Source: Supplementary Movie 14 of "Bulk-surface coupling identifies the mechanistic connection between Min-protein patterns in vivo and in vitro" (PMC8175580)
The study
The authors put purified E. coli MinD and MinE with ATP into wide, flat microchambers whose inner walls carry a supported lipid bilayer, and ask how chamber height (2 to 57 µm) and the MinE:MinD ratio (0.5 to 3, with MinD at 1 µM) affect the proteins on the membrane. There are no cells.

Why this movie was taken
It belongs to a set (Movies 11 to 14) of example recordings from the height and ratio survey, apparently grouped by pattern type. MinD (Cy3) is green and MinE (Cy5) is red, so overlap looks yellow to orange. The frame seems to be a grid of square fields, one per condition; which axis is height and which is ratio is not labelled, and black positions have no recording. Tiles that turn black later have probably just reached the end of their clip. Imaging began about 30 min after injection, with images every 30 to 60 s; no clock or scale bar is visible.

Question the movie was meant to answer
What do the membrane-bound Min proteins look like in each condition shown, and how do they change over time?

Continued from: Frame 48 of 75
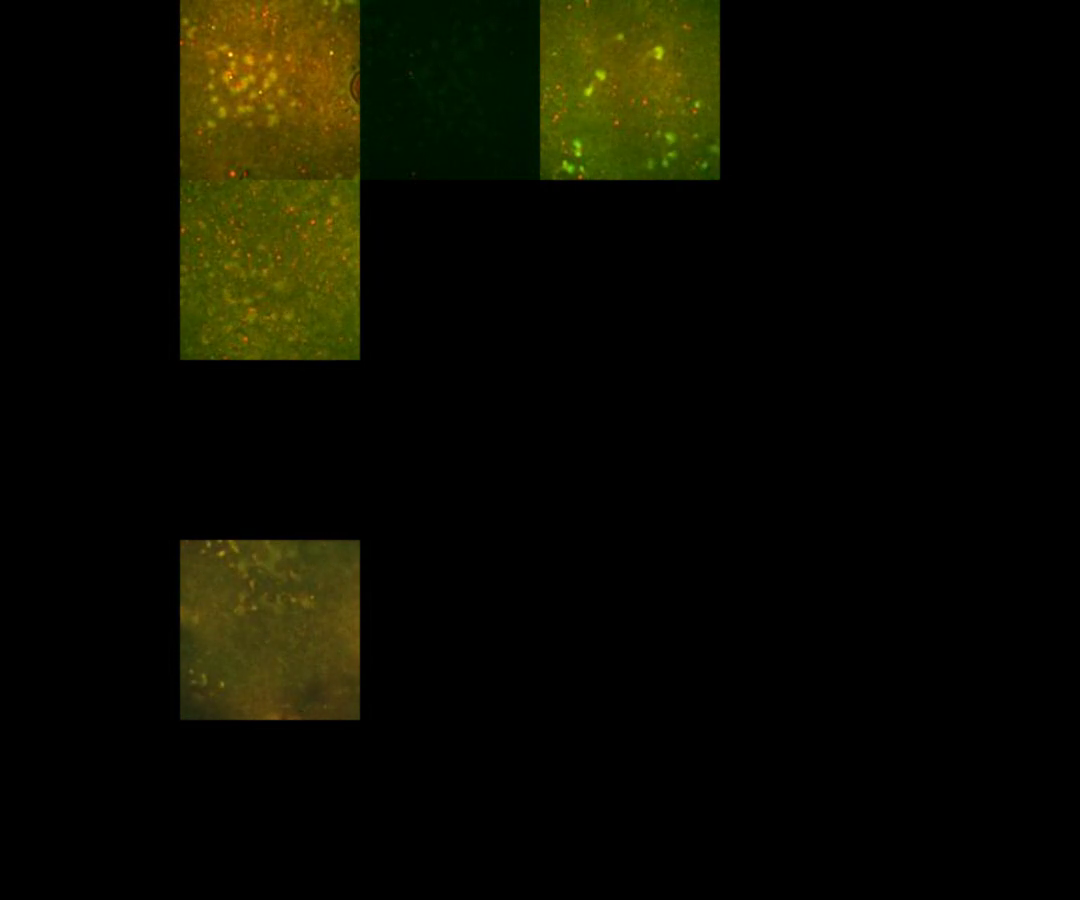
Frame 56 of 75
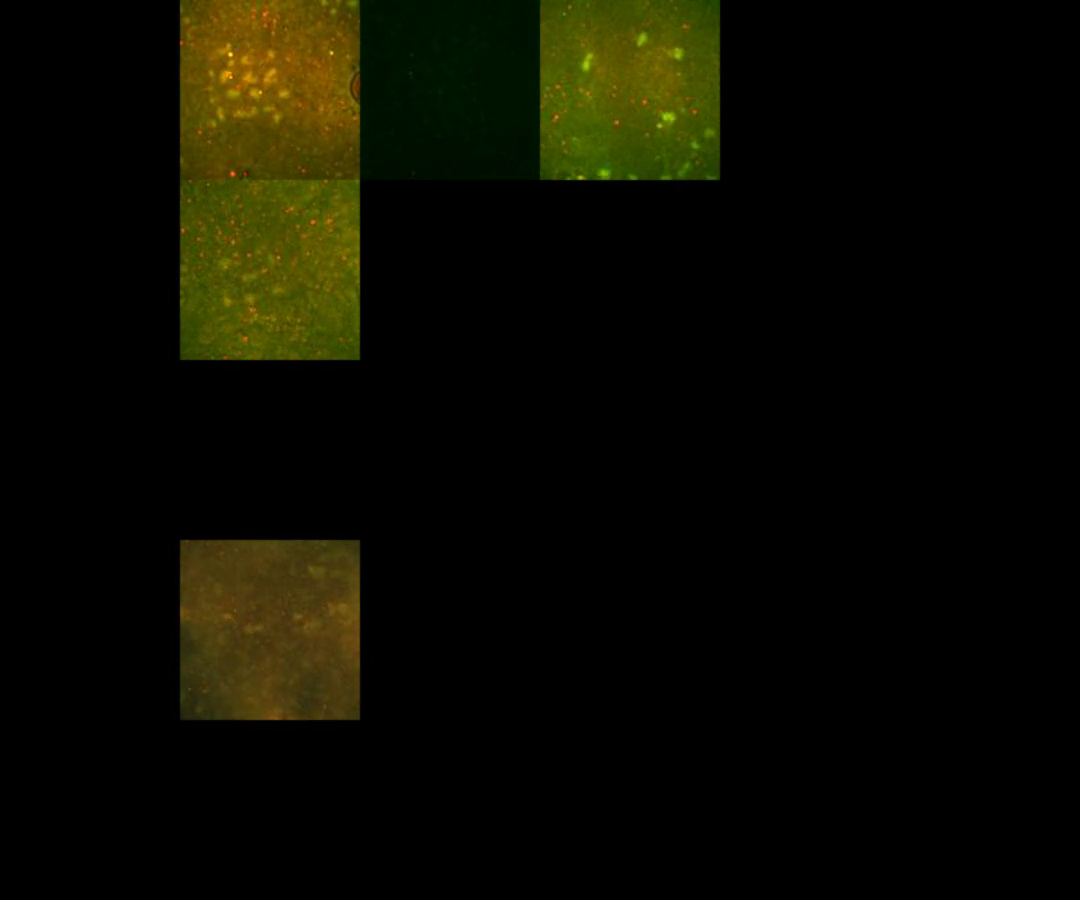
The MinD-rich patches in the top row's last field keep moving as separate domains. The two daughter lobes move steadily apart, nearly doubling their separation over five images. The lower one then breaks into small fragments and fades, while the upper one shrinks, regrows and lengthens, so only one daughter lasts. The lower-right patch gathers into one compact domain, drifts toward the upper edge and gains a small satellite; the upper-right patch and its small neighbour both move sideways. Flow of the whole solution would carry all of them together, so asymmetric MinD binding and MinE-driven release remains the better explanation; the MinE-rich puncta again stay put. The lower-left group shrinks away over several images.

In the isolated lower field, the diffuse rise in MinD passes to the lower edge and is gone within two or three images. The sharp spots then fade first along the upper edge, next in the central chain, with the lower-left ones lingering faintly, leaving broad, faint patches. The staggered loss favours local detachment, though a tilted or drifting focus could contribute.

The second field's patches turn into short bars within the same cluster, another local remodelling. In the field below, the fine domains near the bottom lose contrast gradually.

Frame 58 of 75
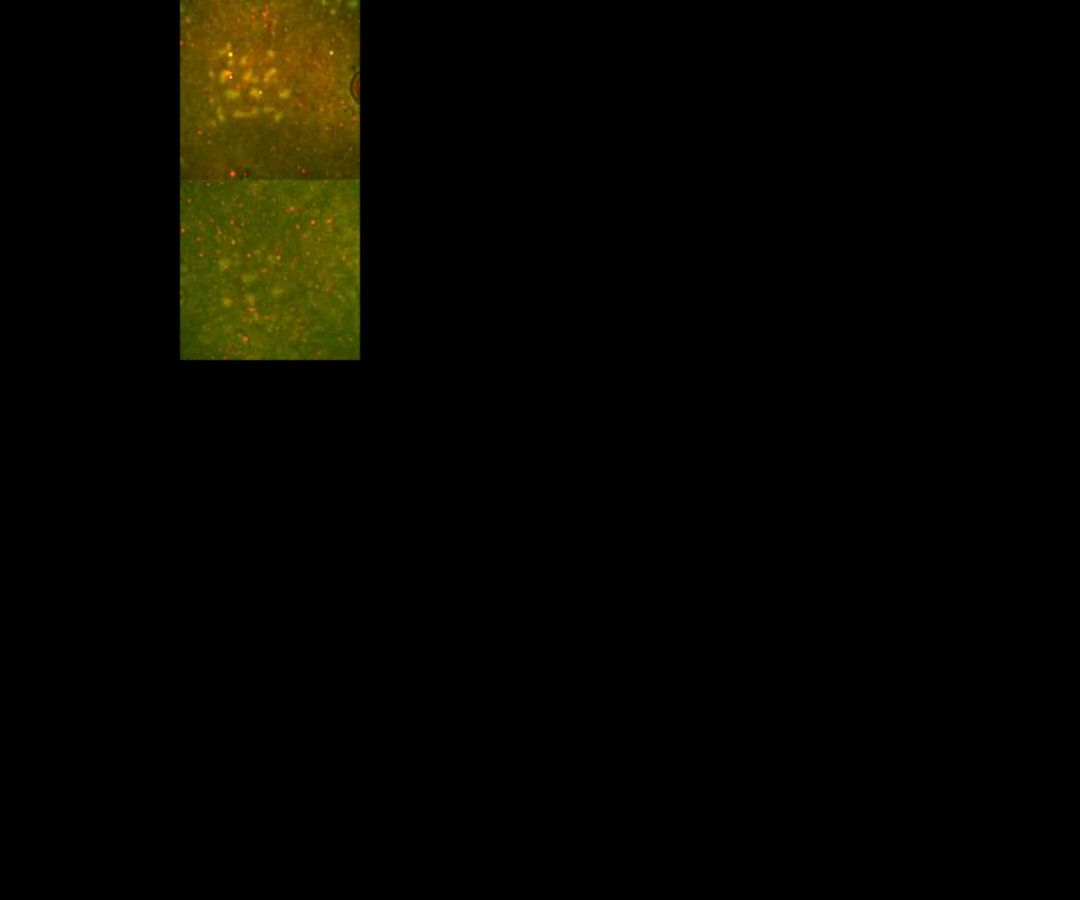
The MinD-rich domains in the top row's last field are still being remodelled in their final recorded image. The lower-right patch stretches sideways from a compact shape, the left-hand patch bunches toward its lower end, and the patch at the bottom edge spreads into a short bar. MinD attachment and MinE-driven release were therefore still active at their edges. Far fewer domains are left than at the start, covering about a fifth of their first area, though those that remain are still bright. That field then goes fully dark between two images, as does the already dim third field. The isolated lower field had turned uniformly blank one image earlier, losing membrane and bulk signal alike. All three almost certainly ran out of recording, so none shows how its pattern ends.

Only two conditions remain. In the top row's second field, the cluster holds its place while individual rounded patches and bars adjust their outlines. In the field below, a few faint, broader MinD-rich patches hold their places among the fixed MinE-rich puncta. The balance of the two proteins and the contrast of the fine domains near the bottom hardly change, so binding and release are close to balanced over these images.

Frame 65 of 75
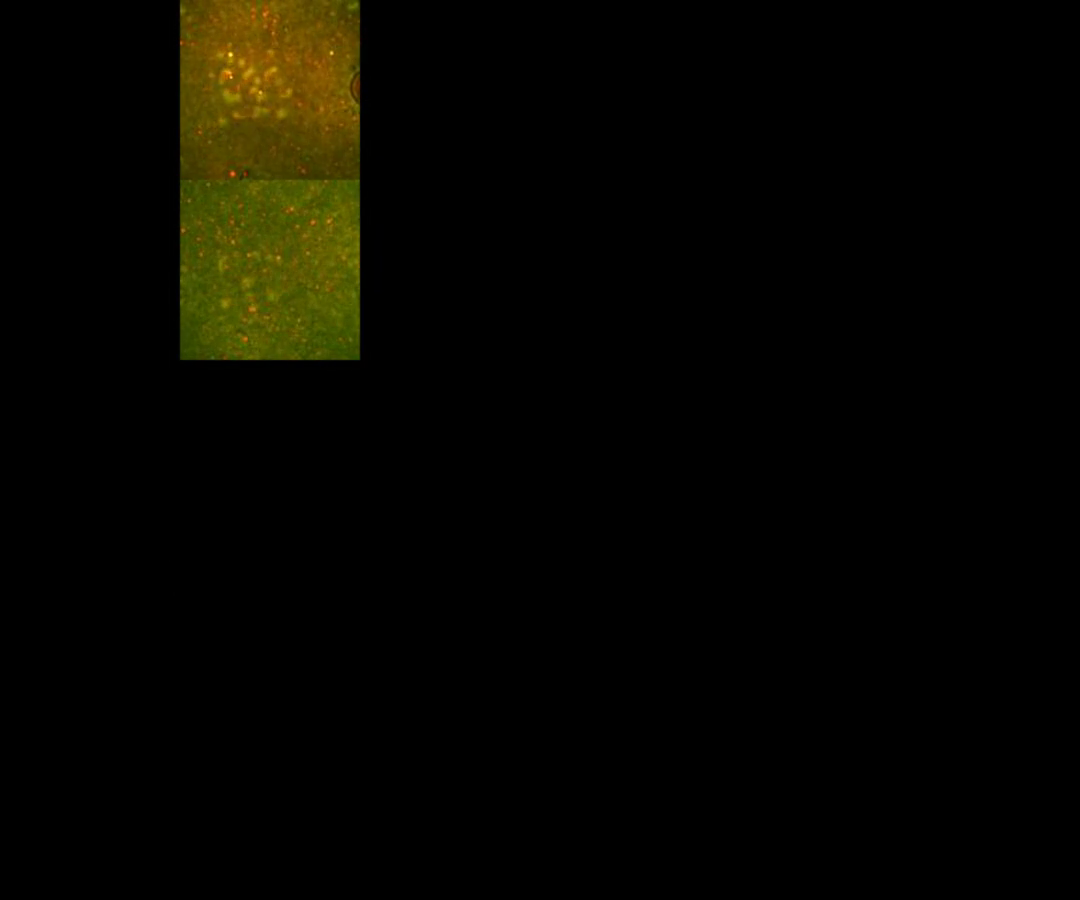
The two remaining Min patterns hold their form, with slow local turnover instead of waves or new domains. In the top row's second field, the cluster keeps its position and spacing while single patches adjust. The long bar along its lower edge dims and loses its clean outline, while the patches beside it become more distinct. MinD binding and MinE-driven release probably stay closely balanced in each patch, so its outline shifts without the cluster spreading. What confines the cluster is unclear; a local difference in membrane or bulk supply is possible.

In the field below, a few faint MinD-rich patches persist through the whole interval, so they are real, slow domains and not flicker. One rounds up from a short bar and shifts slightly toward the lower edge, while the MinE-rich puncta stay in place, which argues against stage drift. The fine domains near the bottom stay indistinct, with no sign of recovery; release, bleaching or focus could each explain that.

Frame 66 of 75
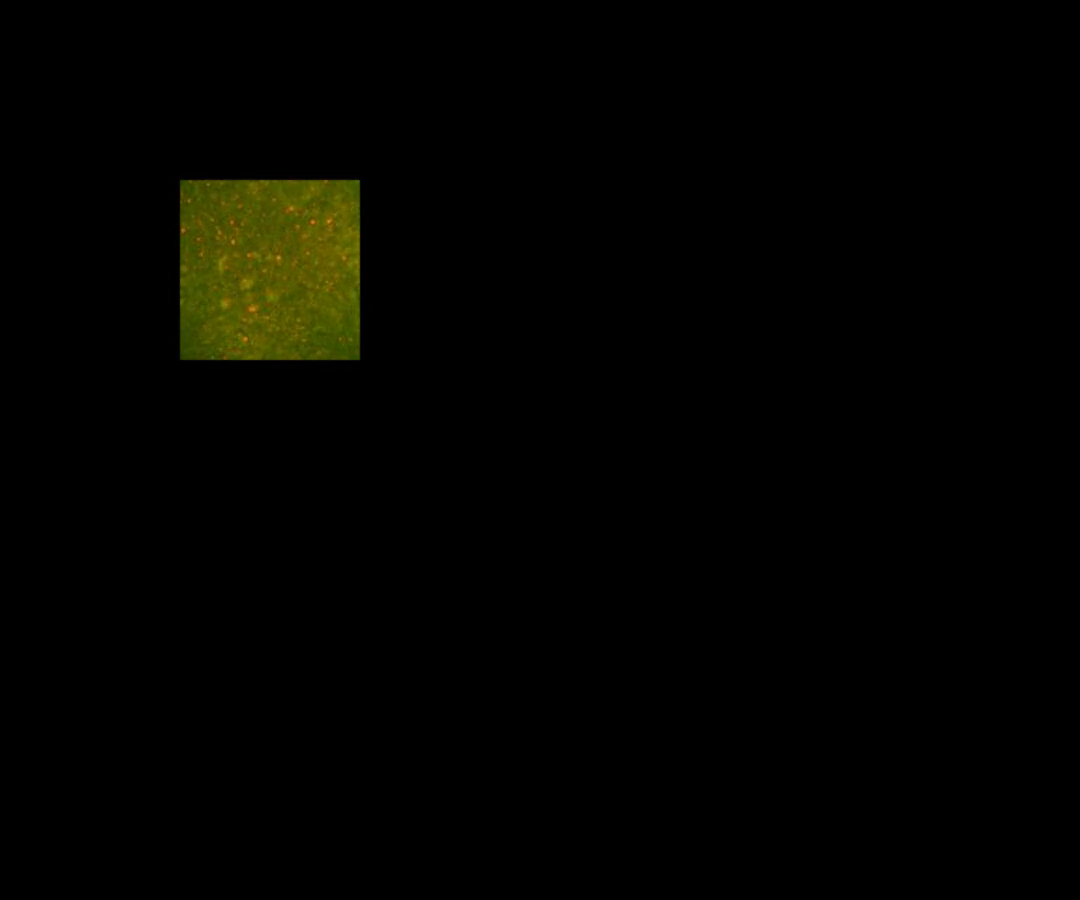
The faint MinD-rich domains in the one remaining field, in the second row, stay where they were. The rounded patches below the centre and the short bar to their left keep nearly the same outlines, and the MinE-rich puncta hold their places. Binding and release therefore produce little net change over one image, consistent with the slow turnover seen before.

The balance across this field shifts very slightly toward MinE, mostly as a diffuse change that leaves the domains unaltered. MinE recruitment would more likely show first in the MinD-rich patches, and the shift is no larger than the usual variation between images, so it probably carries no biology.

The top row's second field loses membrane and bulk signal together, almost certainly because its recording ended. Its cluster of rounded patches was still present one image earlier. Over the whole clip the patches outside the cluster have mostly gone and those inside have thinned to about half their first area, while the cluster's place has held. This condition therefore kept a confined but slowly weakening pattern, with no sign of conversion to waves.

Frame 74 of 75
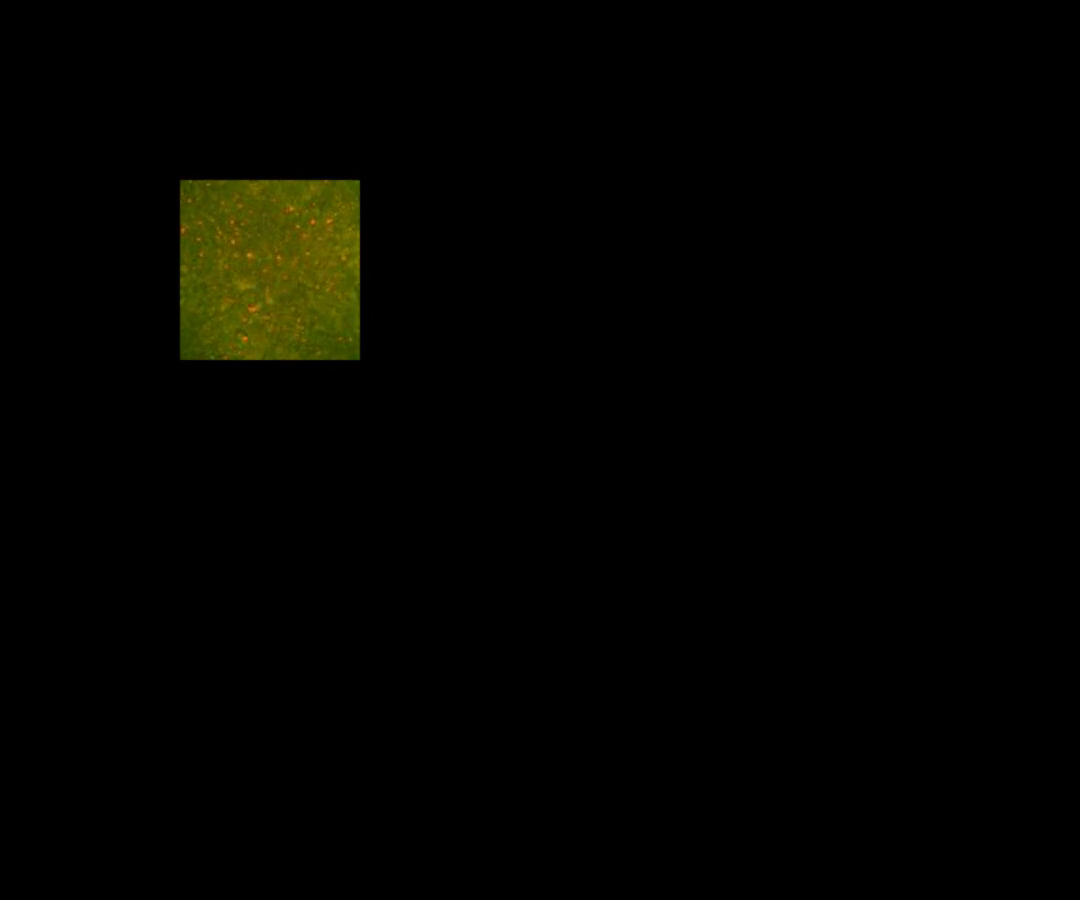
The last recorded field is still remodelling its faint MinD-rich domains, so membrane binding and release have not reached a static state. The short bar on the left fades first, and the lower-left rounded patch disappears into the background a few images later. Meanwhile the central patch spreads sideways into a low, diffuse band, and its right-hand neighbour narrows into an upright bar. MinE-driven release probably outpaces MinD rebinding in the domains that fade, while in the others the two still balance unevenly along the edge, changing their shape.

Most MinE-rich puncta keep their places and stay sharp, so stage drift or a large focus change is unlikely to explain these selective losses. Bleaching would dim the patches together, not one after another. No front or new bright domain appears to replace the lost patches, so this condition ends with weak, slow, local patterning and fewer distinct domains, without converting to waves.

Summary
Purified MinD and MinE form patterns without cells. From other work, MinD-ATP binds the membrane cooperatively and recruits MinE, which triggers hydrolysis and release. The bulk then resupplies MinD after nucleotide exchange. The 75 frames span roughly 37 to 74 min if each is one image, starting about 30 min after injection.

At frame 1, all eight conditions are already patterned, mostly as separate patches. One field (second row, third) carries wave trains near its left edge from the first images and adds a lower-right spiral by about frame 18, with dots persisting. Its domains turn over about every two images, roughly one to two minutes, unless sampling hides a faster cycle. The top row's last field keeps blobs that open, drift and split until frame 57, while their total area falls about fivefold. Its second field keeps a cluster in place through frame 65, though the patches thin. The third field darkens almost completely by frame 31, in bare areas and fixed puncta too, so bleaching is the best explanation; faint patches still remodel beneath it. The second row's first field holds small dots that are replaced within about five images. The isolated lower field repeatedly loses and regains patches. The second row's middle field weakens to a few slow domains by frame 74. Lasting blackouts almost certainly mark clip ends.

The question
The movie answers partly. Membrane-bound Min proteins appear mainly as patches, blobs, dots or short bars, with MinD and MinE largely overlapping (frame 1). Most of these remodel locally rather than forming wave trains (frames 1 to 74). Only one field shows extended arcs and a spiral (frames 1 to 40). Pattern type usually holds within a clip, but speed differs widely: about two images per cycle in the arc field, two or three images for the large blobs, ten or more for the slow clusters.

The movie cannot link patterns to specific heights or ratios, because the axes are unlabelled. Clips differ in length, sampling close to the wave period leaves the arc field's direction uncertain, and fading may reflect bleaching or focus as well as release.

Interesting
1. Dots, wave trains and a spiral coexist in one chamber (frames 18 to 40). The system could be multistable, or local composition could vary, since the dots lie in a MinD-richer area. In other work, travelling and stationary Min patterns can coexist or switch (PMC8155659). Movie 11 shows continuous waves at the same position in its grid, so one condition may support both if the layout is shared. Coexistence is clear; the cause is uncertain. Test: map the local MinE:MinD ratio, then release a light-activated MinE locally and see whether dots convert to waves and stay converted.

2. The top row's second field confines its cluster to one region (frames 1 to 65), and the third field is most active in nearly the same region. Their fixed puncta coincide, so both probably view the same chamber spot. A local difference in bilayer, chamber height or illumination could therefore set the limits. Confidence in the confinement is high, in the cause low. Test: label the lipid, measure its mobility by FRAP, image floor and ceiling separately, and repeat at a shifted stage position.

3. MinD-rich domains drift in different directions, and one splits into two lobes that move apart before one of them breaks up (frames 47 to 56). Uneven binding and release at their edges probably drive this; moderately sure. Test: image faster while tracking single MinD molecules and inert beads, to separate turnover from flow.

